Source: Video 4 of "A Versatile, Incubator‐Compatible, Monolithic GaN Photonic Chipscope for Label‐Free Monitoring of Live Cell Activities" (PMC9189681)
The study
The authors build a small device that fits in a cell incubator. It combines a GaN chip, whose photocurrent depends on the refractive index at its surface, with a mini differential interference contrast (DIC) microscope, and they test it on several kinds of live-cell activity.

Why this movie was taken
It is the imaging side of the cell differentiation test. Human monocytic THP-1 cells, which normally grow in suspension, are put in the chip chamber and given PMA (25 ng/mL), used to induce differentiation towards macrophages (M0). It is a single grey panel of label-free DIC (reflected 520 nm green light, 40x, 0.6 NA objective); there is no fluorescent marker, and grey shading reflects optical path differences. Printed labels give two-hour time blocks, from "0-2 hour" in the first frame to "22-24 hour" in the last. Frame interval is not stated, no scale bar is visible in the frames supplied, and it is unclear whether time 0 is seeding or PMA addition.

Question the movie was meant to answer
Do the position, shape, area and surface contact of the cells change over a day with PMA, and if so when?

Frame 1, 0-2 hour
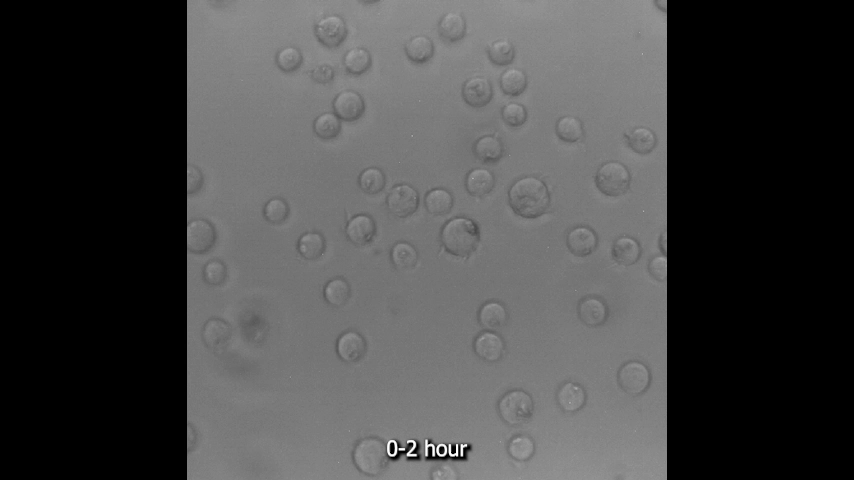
THP-1 cells are human leukaemic monocytes that normally grow in suspension, held round by a tense actin cortex and making little use of surface adhesion. PMA mimics diacylglycerol and activates protein kinase C. In other THP-1 work, this leads over hours to days to cell-cycle exit, higher expression of β2 integrins such as CD11b, and a rebuilt actin skeleton, so that the cells attach and spread as macrophage-like M0 cells. The experiment asks when that change in shape and contact appears; without a marker, DIC can show spreading and movement but not macrophage identity.

In this first block the population still looks monocytic: nearly all cells are round, smooth-edged and scattered singly or in small touching groups, with none flattened. Their diameters vary about twofold, probably reflecting cell-cycle stage and some polyploid or already enlarged cells. A minority carry fine spikes or small ruffles at the rim, most clearly the two largest cells near the centre, so their cortical actin is active and they may be probing the chip. Whether PMA caused this cannot be told without an earlier frame. Most cells have settled into one focal plane, but blurred shapes beside one cell suggest others, or debris, still floating above. Settling alone does not show adhesion.

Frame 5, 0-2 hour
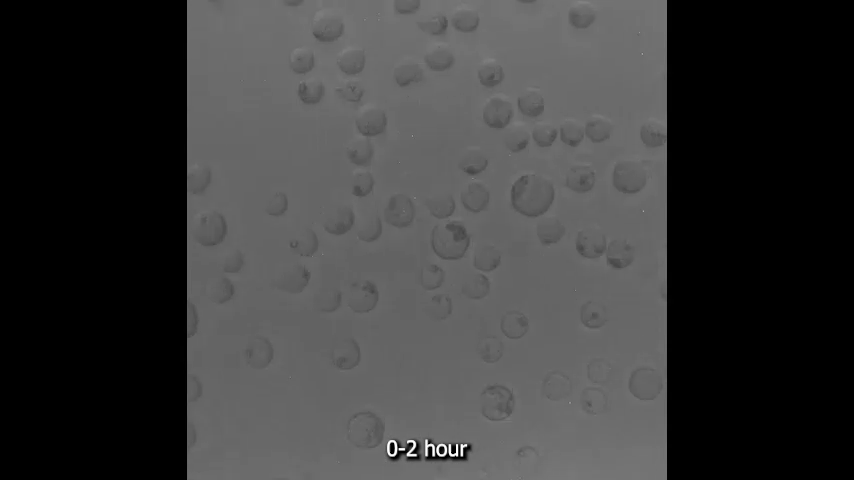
The THP-1 cells are still settling and shifting on the chip, without macrophage-like spreading. Cells in the focal plane rise from about 50 to more than 60, and the blurred shapes have gone. This fits the earlier idea that some were still floating, though sideways arrivals could add to the count.

Many cells shift by up to about a cell diameter and then part or all of the way back, which a stirring medium or a displaced field would produce. Their net moves still differ between neighbours, so rigid displacement alone cannot explain them, and the cells are probably weakly held and easily rolled. Some gather, including four that now form a close row beside the largest cell, so cells touch, but active crawling need not be involved.

Outlines remain mostly round and the largest cells keep roughly their diameter, so there is no clear gain in contact area. One cell has a pointed tail, a possible sign of polarization. The lost rim spikes and new dark patches coincide with a field-wide contrast change, so they do not establish cortical or internal remodelling.

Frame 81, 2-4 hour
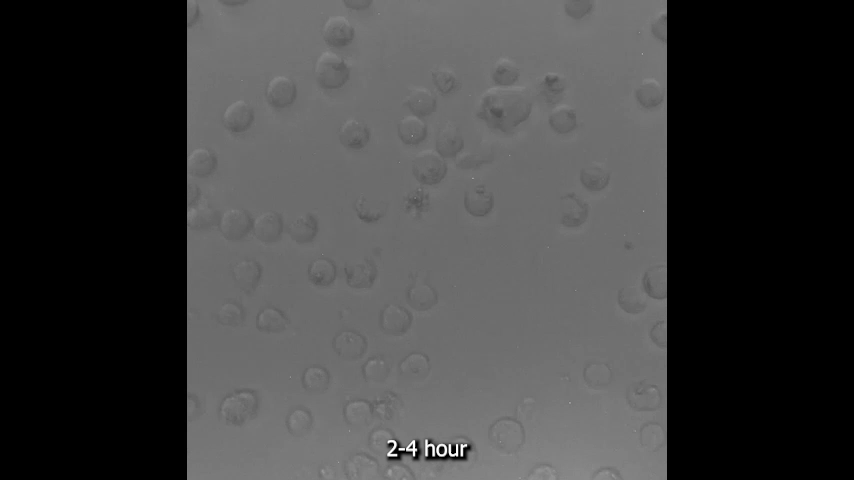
Most THP-1 cells are being carried across the chip in a common stream, so firm adhesion is still the exception. From early in the first block nearly all of them travel toward the same edge of the field. The stream speeds up until neighbours pass at more than half a cell diameter per frame, and new cells keep replacing those that leave. Medium flow or convection acting on loosely resting cells explains this better than crawling, because round cells of every size join in and their speeds vary smoothly across the field. One carried cell stretches briefly into a spindle, as a tethered cell pulled by flow would.

Displacement of the chip cannot be the cause, because one small, crumpled body keeps its place while the stream passes it. It is probably anchored, but could equally be a damaged cell stuck to the surface. Early in the 2–4 hour block several round cells beside it also stall, and arrivals bank up into a central cluster that later loosens. Some cells therefore grip for a while, then let go.

One large cell, swept along with a ragged partner, becomes broad and angular with a pointed edge; rolling or deformation could produce this as readily as early spreading. Several ragged bodies are probably dying cells or fragments. Most outlines remain round, so PMA has not yet visibly driven spreading.

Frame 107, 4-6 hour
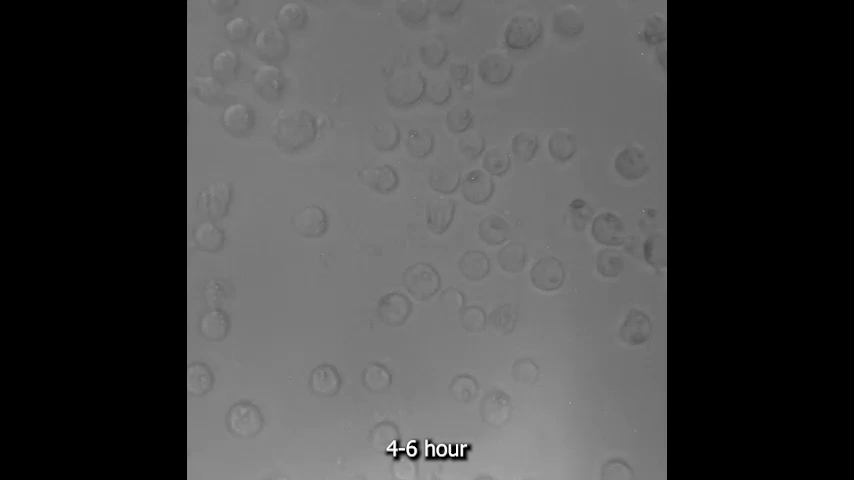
The THP-1 stream continues into the 4–6 hour block, so the population remains weakly attached. About 60 cells occupy the focal plane at any time, but most are carried toward the same edge as before and replaced from the opposite side. Curved rows and touching groups form where arrivals crowd together, then break up, so contacts between cells stay loose. Nearly all outlines are round and the largest cells are no broader, so any PMA signalling has not yet produced widespread spreading.

The broad angular cell rounds up as it is swept along, then leaves the field with the stream. This weakens the earlier suggestion of early spreading, as a firmly spread cell would not travel so readily. The small crumpled body and a ragged, dark-capped one instead hold their places to the end of the 2–4 hour block while neighbours stream past; a similar dark-capped body now lies elsewhere. Staying put may therefore mark sticky, dying cells as much as differentiating ones.

One central cell tapers to a point, perhaps polarizing, but its ridged edges could come from movement during capture.

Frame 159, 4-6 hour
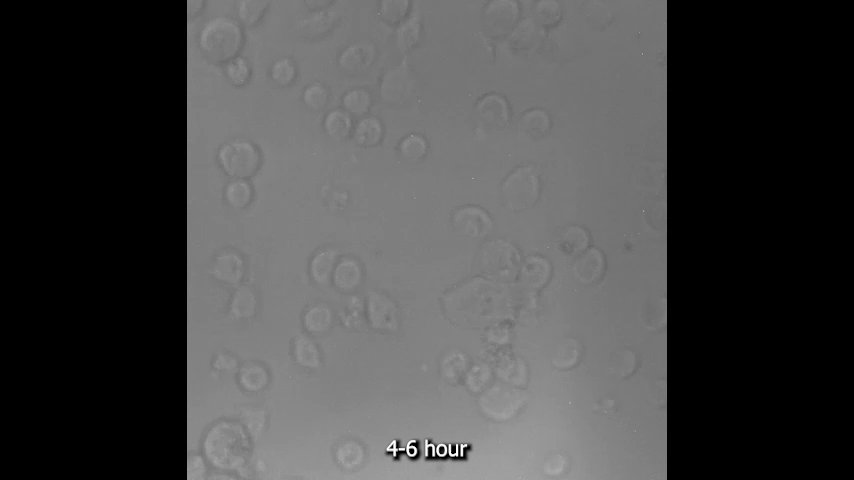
The THP-1 stream stops late in this block, and nearly all cells then hold their places. Until then they are swept toward the same edge as before. Movement dies away across the whole field within about a quarter of an hour, if the block is evenly sampled, leaving most cells within a fraction of a diameter of their positions. So abrupt and shared a stop suggests that the medium calmed, although firmer grip may have helped hold the cells. In another THP-1 time course CD11b transcripts rose only after 12 hours (PMC7347797), so grip this early would probably rely on integrins already present and activated by PMA.

One giant cell, about 1.4 times as wide as the largest cells in the first frame, enters from the field edge already large and round, with a granular clump at its rim. It slows with its neighbours, loses its round rim and becomes a broad, faint, angular sheet. Actin-driven flattening would lower its optical relief this way, making it the best spreading candidate so far. However, neighbours blur its far edge, focus has softened, and a dying cell could also collapse.

A few other cells then become tapered, angular or tailed, suggesting polarization or local anchorage. Most remain round, and macrophage identity remains unproven.

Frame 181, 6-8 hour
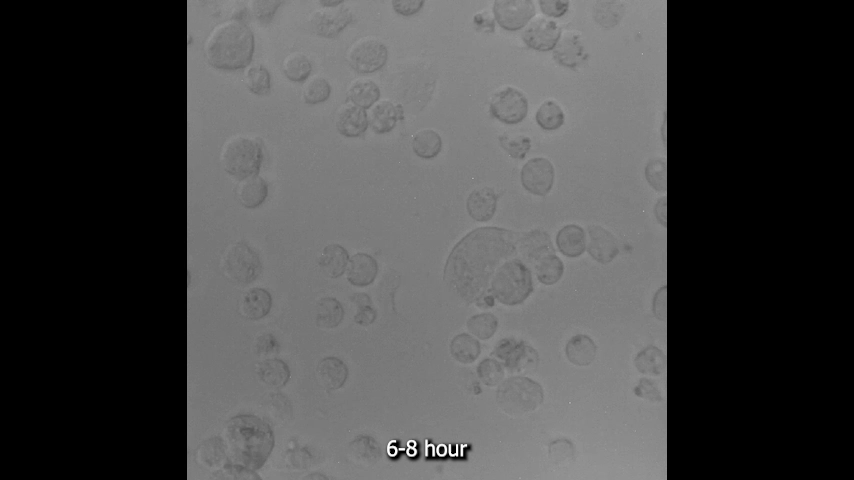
The THP-1 cells now hold their places, and most of them do so before they spread. The four-cell group, the touching pairs and many single cells keep their arrangement into the 6–8 hour block, yet stay round. A small, nearly common displacement at times is field drift, not migration. One loose, ragged body meanwhile travels about four cell diameters past these stationary cells before it lodges. If residual flow carries it, its neighbours are holding against that flow, which strengthens the case for attachment; it could also be crawling. Adhesion therefore probably comes before actin-driven flattening.

The giant cell, if correctly followed through its crowded cluster, rounds up with a sharp rim, shifts sideways, then re-expands into a broad crescent beside its neighbours. Such reversibility argues against simple collapse, and suggests its contacts are not yet stable. Another cell, beside the four-cell group, stays a faint, low-relief sheet, a stronger candidate for sustained spreading. One formerly round cell has tapered, probably polarizing.

The darker, grainier cells coincide with a field-wide contrast change, so they do not show new granules.

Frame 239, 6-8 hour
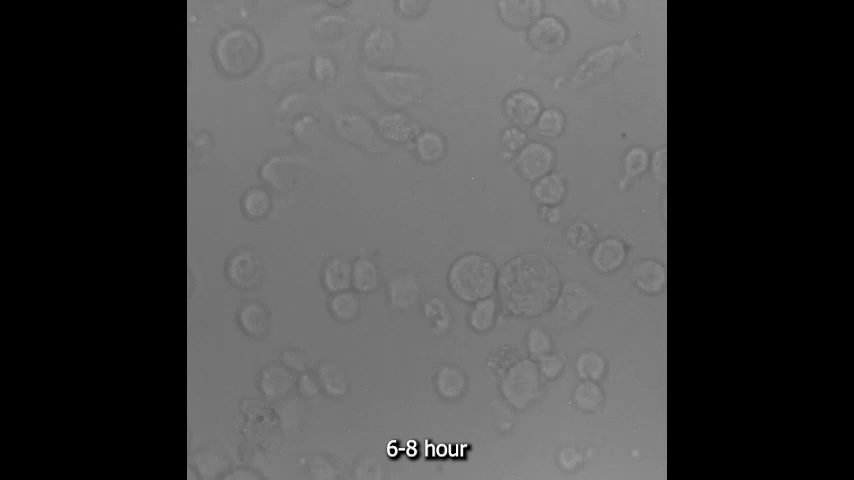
Spreading is now reaching a visible minority of THP-1 cells, and it is reversible. Most cells still keep their places, so the earlier order, adhesion before flattening, holds. Near the giant cell, one smooth round neighbour elongates, then thins into a faint angular sheet. On the opposite side of the field, the upper cell of a touching pair flattens with a tail while its partner stays round and fixed, so responses differ even between neighbours.

The giant cell also moves: as a low, broad crescent it slides around its large round neighbour and ends on the other side, while cells nearby stay put. Crawling with traction on that neighbour is more likely than flow. It then cycles through a low sheet and a teardrop with a ruffled end, and returns to a sharp disc. Actin protrusion is probably competing with cortical contraction before its adhesions mature.

One granular, ragged body flattens, stretches into a spindle, retracts and stretches again; it is probably alive, so I was too quick to read such bodies as dying. The large dark cell at the edge instead becomes a rough, faint patch, perhaps dying. The paler cell centres probably reflect a focus shift.

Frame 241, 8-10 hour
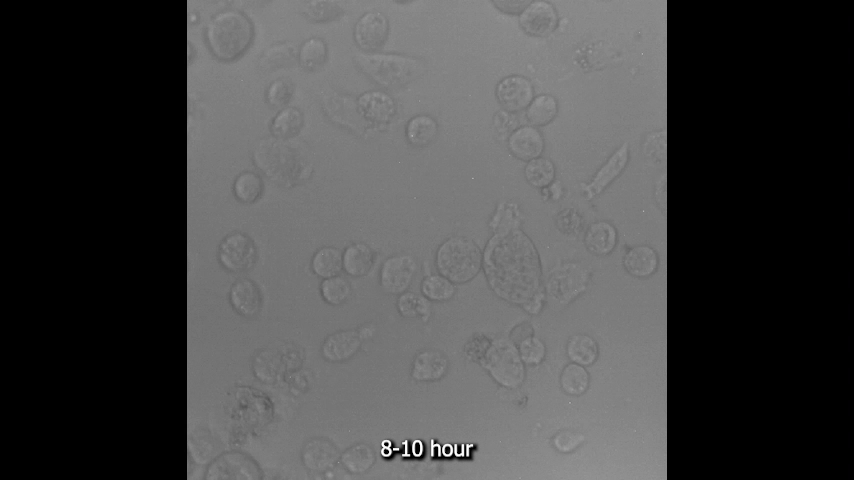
The THP-1 population keeps its grip on the chip while a growing minority polarizes. After allowing for a small common drift, the upper chain of cells, the touching trio and the lower pair keep their arrangement and stay round, so the split between neighbours persists.

The giant cell changes most: from a disc it becomes an elongated pear with a ruffled lobe at one end and a smaller knob at the other. Actin-driven protrusion at one pole is the likely cause, with the cortex still holding the cell body taut. Its large round neighbour does not follow.

The tailed cell near the edge probably becomes the straight spindle now lying beside its old place, and another cell extends a neck with a small terminal knob. Some low sheets persist, including the pointed one in the upper group, so flattening can be sustained. The earlier spindle is now a faint granular patch, which could be thin spreading or degeneration; calling it alive was perhaps too confident. Crisper granules across many cells probably reflect better focus.

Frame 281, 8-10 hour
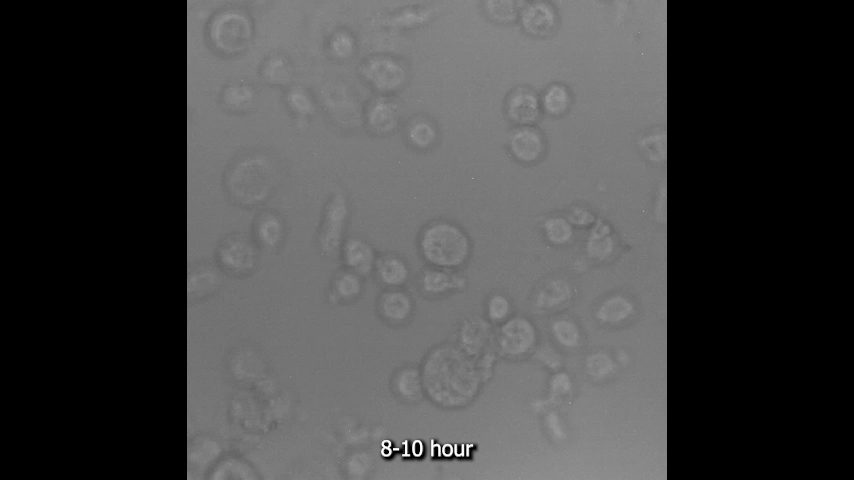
Attached THP-1 cells are now becoming motile, repeatedly reshaping and crawling instead of settling into stable spreading. The giant cell pulls its pear shape back, rounds to a disc, then travels about two diameters away from its large round neighbour, which barely shifts, so drift or flow is an unlikely cause. Its ruffled lobe switches sides repeatedly and finally points roughly back along its path, so its actin-driven protrusion probably lacks a lasting front. Contact with a granular neighbour on the way could also be pulling on it, and their borders are hard to separate.

The faint granular patch near the edge gathers into a narrow cell, stretches into a long spindle and apparently leaves the field; it was probably alive after all, not degenerating. One cell of the touching trio elongates and peels away, the upper chain loses a member, and its pointed low neighbour probably re-contracts to a compact oval.

Many cells remain round; the softer rims and halos at the end probably reflect focus.

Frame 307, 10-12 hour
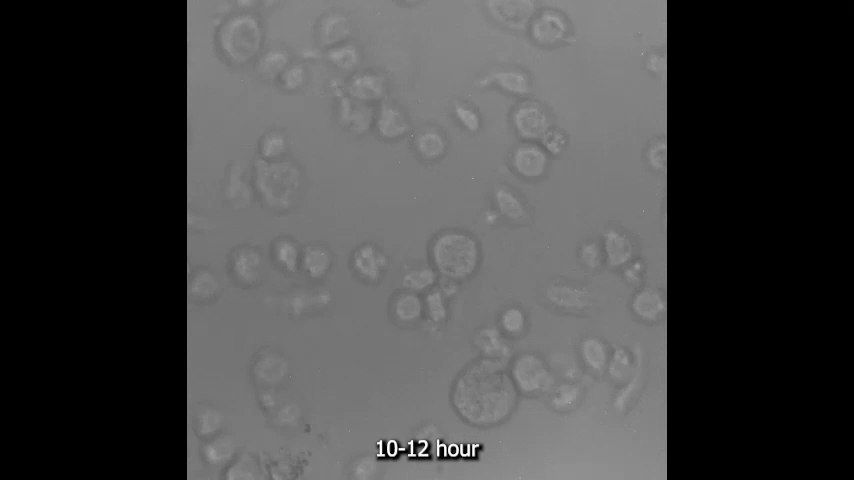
The THP-1 cells are polarizing more widely, but still as cycles of extension and re-rounding. A round cell leaves the small group near one edge, stretches into a spindle, then forms a neck and knob as it shifts position. The small partner in the touching trio apparently elongates, slides over its neighbour and becomes tailed, while a granular body of uncertain origin remains beside the trio. One oval cell rounds, turns angular, rounds again, then thins into a faint elongated sheet. Actin protrusion and new adhesions probably still compete with cortical tension.

The giant cell largely stops travelling: it briefly becomes oval with an extension, then returns to a disc. A granular clump sits apart against its smooth rim, so part of what I called its ruffled lobe may have belonged to this neighbour.

The giant's large round neighbour and many others stay round, so PMA has produced an asynchronous response, not uniform spreading. Macrophage identity remains untested.

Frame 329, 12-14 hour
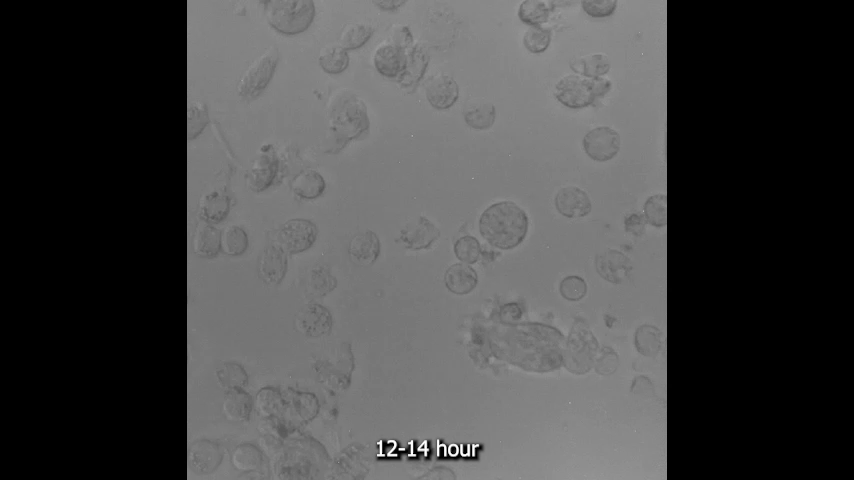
The THP-1 cells are remodelling both their shapes and their contacts, but few hold a spread form. A narrow cell among the group below the giant's large round neighbour stretches into a bridge to the granular clump on the giant, lets go of its old contacts, branches and shortens against the giant. Traction on a new contact followed by rear release would explain this transfer, although the clump hides which cell pulls.

The giant itself flattens raggedly, rounds, then elongates to an oval with a fringe at one end, which may be its own lamella or the clump's cell.

A formerly round cell between the giant's neighbour and the near-edge group stays angular throughout and ends low and ragged-edged, making it a good candidate for lasting, actin-based spreading. Its big round neighbour does not follow.

Almost all cells shift together at the block change, so that is field displacement, not migration; darker granules accompany the contrast change.

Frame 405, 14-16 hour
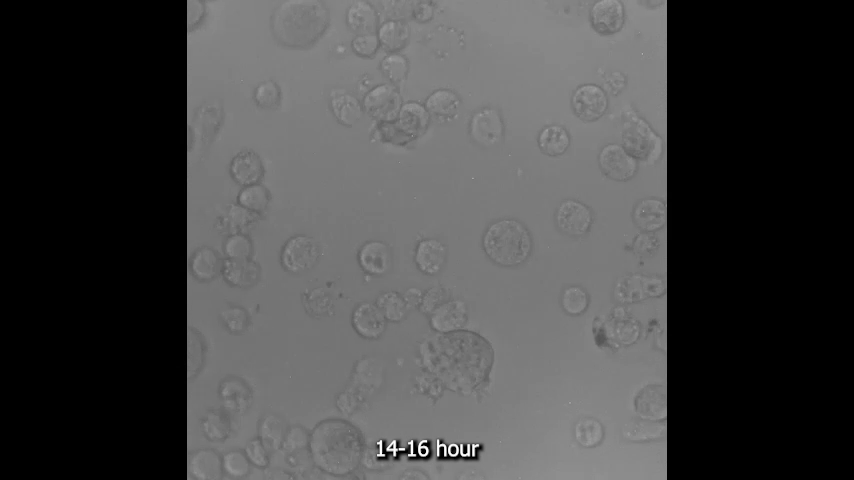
The giant THP-1 cell now crawls with a more consistent front, although the population as a whole is no flatter. From an oval it contracts to a dark, compact body, re-expands, then travels about one diameter while its large round neighbour holds its place. A ragged fringe stays on the advancing side and a smooth edge trails, which fits actin-driven protrusion in front and contraction behind. Mid-way, a ragged body and a smooth disc lie side by side, so a second cell may be overlapping or pulling it; DIC cannot separate this from folding, engulfment or fusion.

The angular cell I proposed for lasting spreading has re-rounded almost in place, so that spreading was also reversible. The group below the large neighbour loosens, and a row of mostly rounded cells now reaches the giant.

A dark-capped cell, probably the same one throughout, crosses several diameters past stationary neighbours, crawling or weakly held, perhaps carrying debris. Paler centres and rim halos probably reflect focus.

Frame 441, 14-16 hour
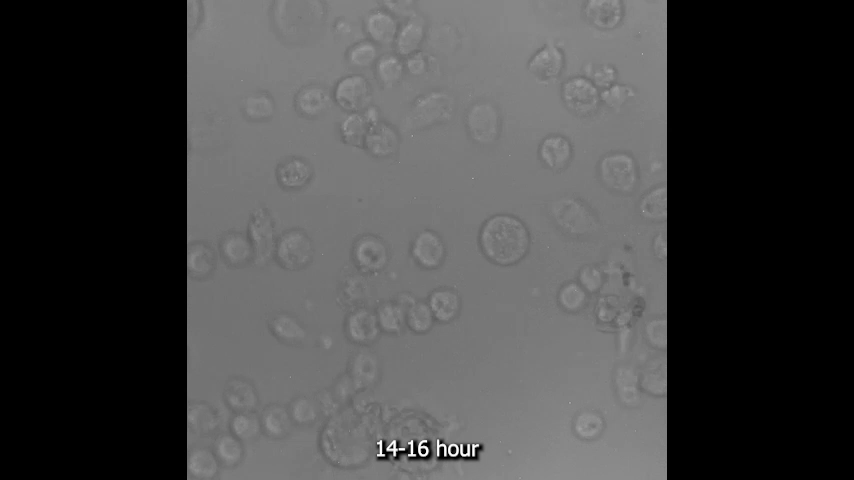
The giant THP-1 cell breaks from its neighbours, crawls on and docks against another large cell, so contacts are being exchanged more than spread area is gained. It first rounds into a disc, then moves just over a diameter toward the field edge. The last cell of the row briefly points a tail after it, then re-rounds, as expected if a sticky contact was stretched and released. The fringe now lies to the side of the path, so the front is less consistent than I proposed. Where the two giants meet, both lose their smooth rims; ruffling is likely, and fusion cannot be judged.

An oval cell beside the giant's former large round neighbour flattens into a low, elongated sheet and holds it almost in place, as does one below the upper cluster; both are candidates for more stable adhesion. A stretched, knobbed cell instead shortens to an oval.

The dark-capped cell stops travelling far, and its cap changes sides, probably by cell rotation or handling of attached debris.

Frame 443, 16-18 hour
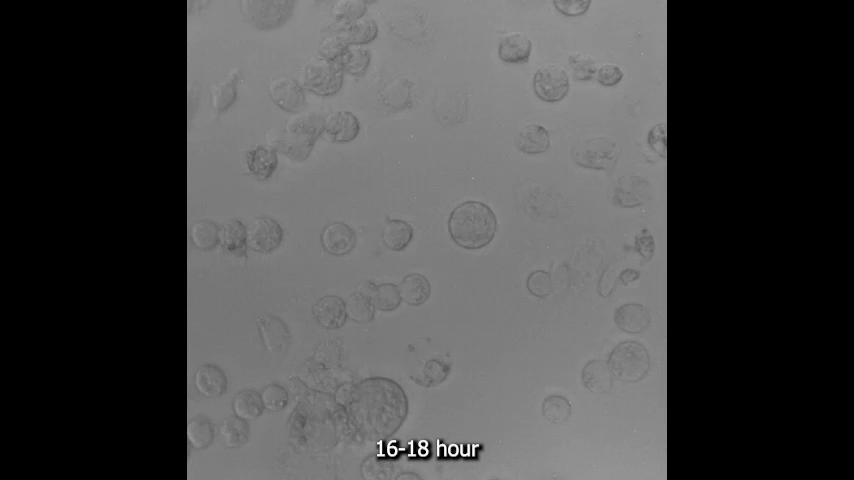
Spreading has reached more THP-1 cells in this interval, and some earlier flattening has lasted. Almost everything shifts by the same amount, which is field displacement; once that is removed, the row of four and the large round cell have not moved. The oval cell beside that large cell remains a sheet and is now fainter still. Two other ovals on the upper side have also lost their rims and become low sheets, one cell of the trio broadens, and a formerly round single cell has become a tailed spindle. Focus is crisper, but sharp-rimmed neighbours make real thinning likely, probably through actin protrusion on stronger adhesions.

The docked giants diverge: one is smooth and taut on its free side, while the other is low and ragged. They look like two bodies, with no sign of completed fusion, though their shared border is crowded.

The dark-capped cell has left its place; a similar body now lies near the giants, but its identity is uncertain.

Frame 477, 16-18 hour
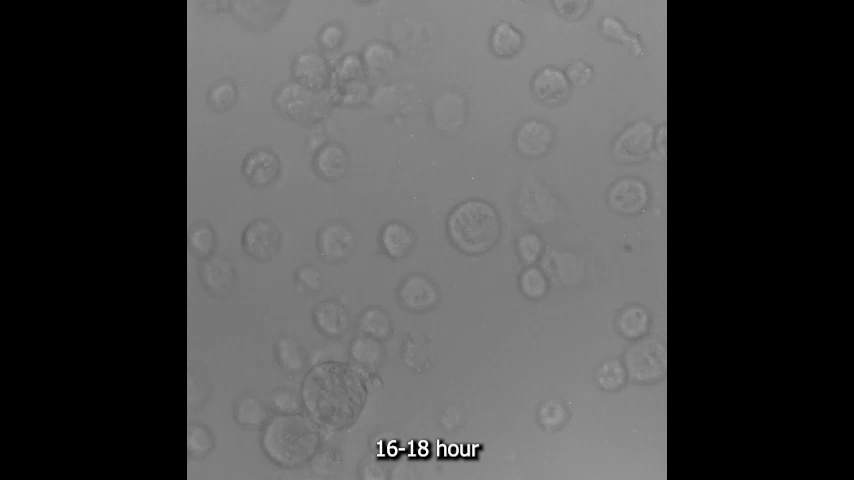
Flattening proves temporary in several THP-1 cells, while a few hold their low shape. The tailed spindle near the edge re-rounds almost in place, and a broad oval on the opposite side regains a full rim; I was too ready to count such cells as lasting gains. The sheet beside the large round cell and another below the upper cluster change outline but stay put, so they remain the best candidates for stable adhesion.

The ragged giant gathers itself back into a smooth disc. Its partner moves nearly a diameter, with the frayed side leading and a smooth rim behind, until a ruffle or retraction tuft shows at its rear. Actin-driven protrusion and rear contraction probably move it, though traction between the two could help. They end as two distinct discs, arguing against completed fusion.

The row of four breaks as its middle cells move toward the giants, so those contacts were also temporary. Halos and paler centres probably reflect focus.

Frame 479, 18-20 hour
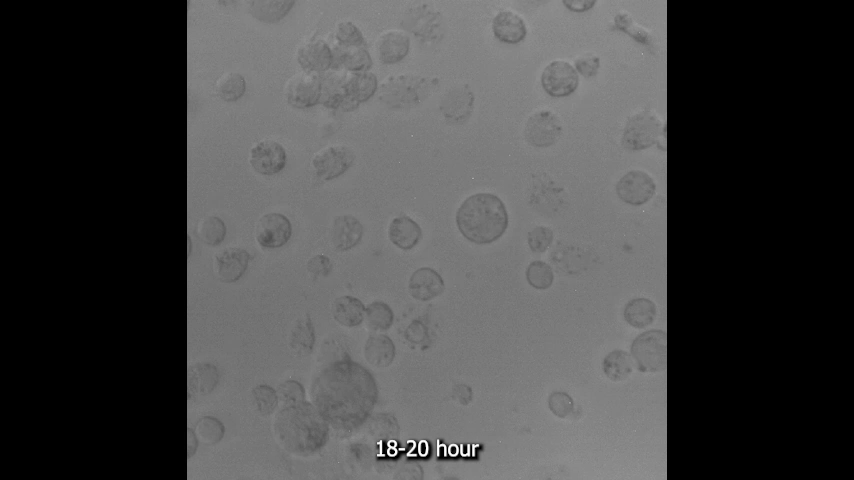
Flattened THP-1 cells hold their places into the 18–20 hour block, so a minority probably has more stable adhesion. After allowing for a common field displacement, the two sheets near the large round cell and those beside the upper cluster have barely moved. They now appear as thin, granule-dotted areas with little rim; crisper focus reveals much of this, so new granules cannot be claimed. Below the large cell, one former low sheet shows a round centre inside a wider granular skirt. Its nuclear region may be surrounded by spread cytoplasm, although a dying cell could look similar.

Polarization continues elsewhere: a round cell above the row is now oval and frayed, and one near the giants has a pointed tail. Both giants lose their smooth rims, the larger gaining a small point, probably through renewed ruffling, while their shared border remains unclear. The large round cell stays taut and sharp-edged, so the response is still uneven.

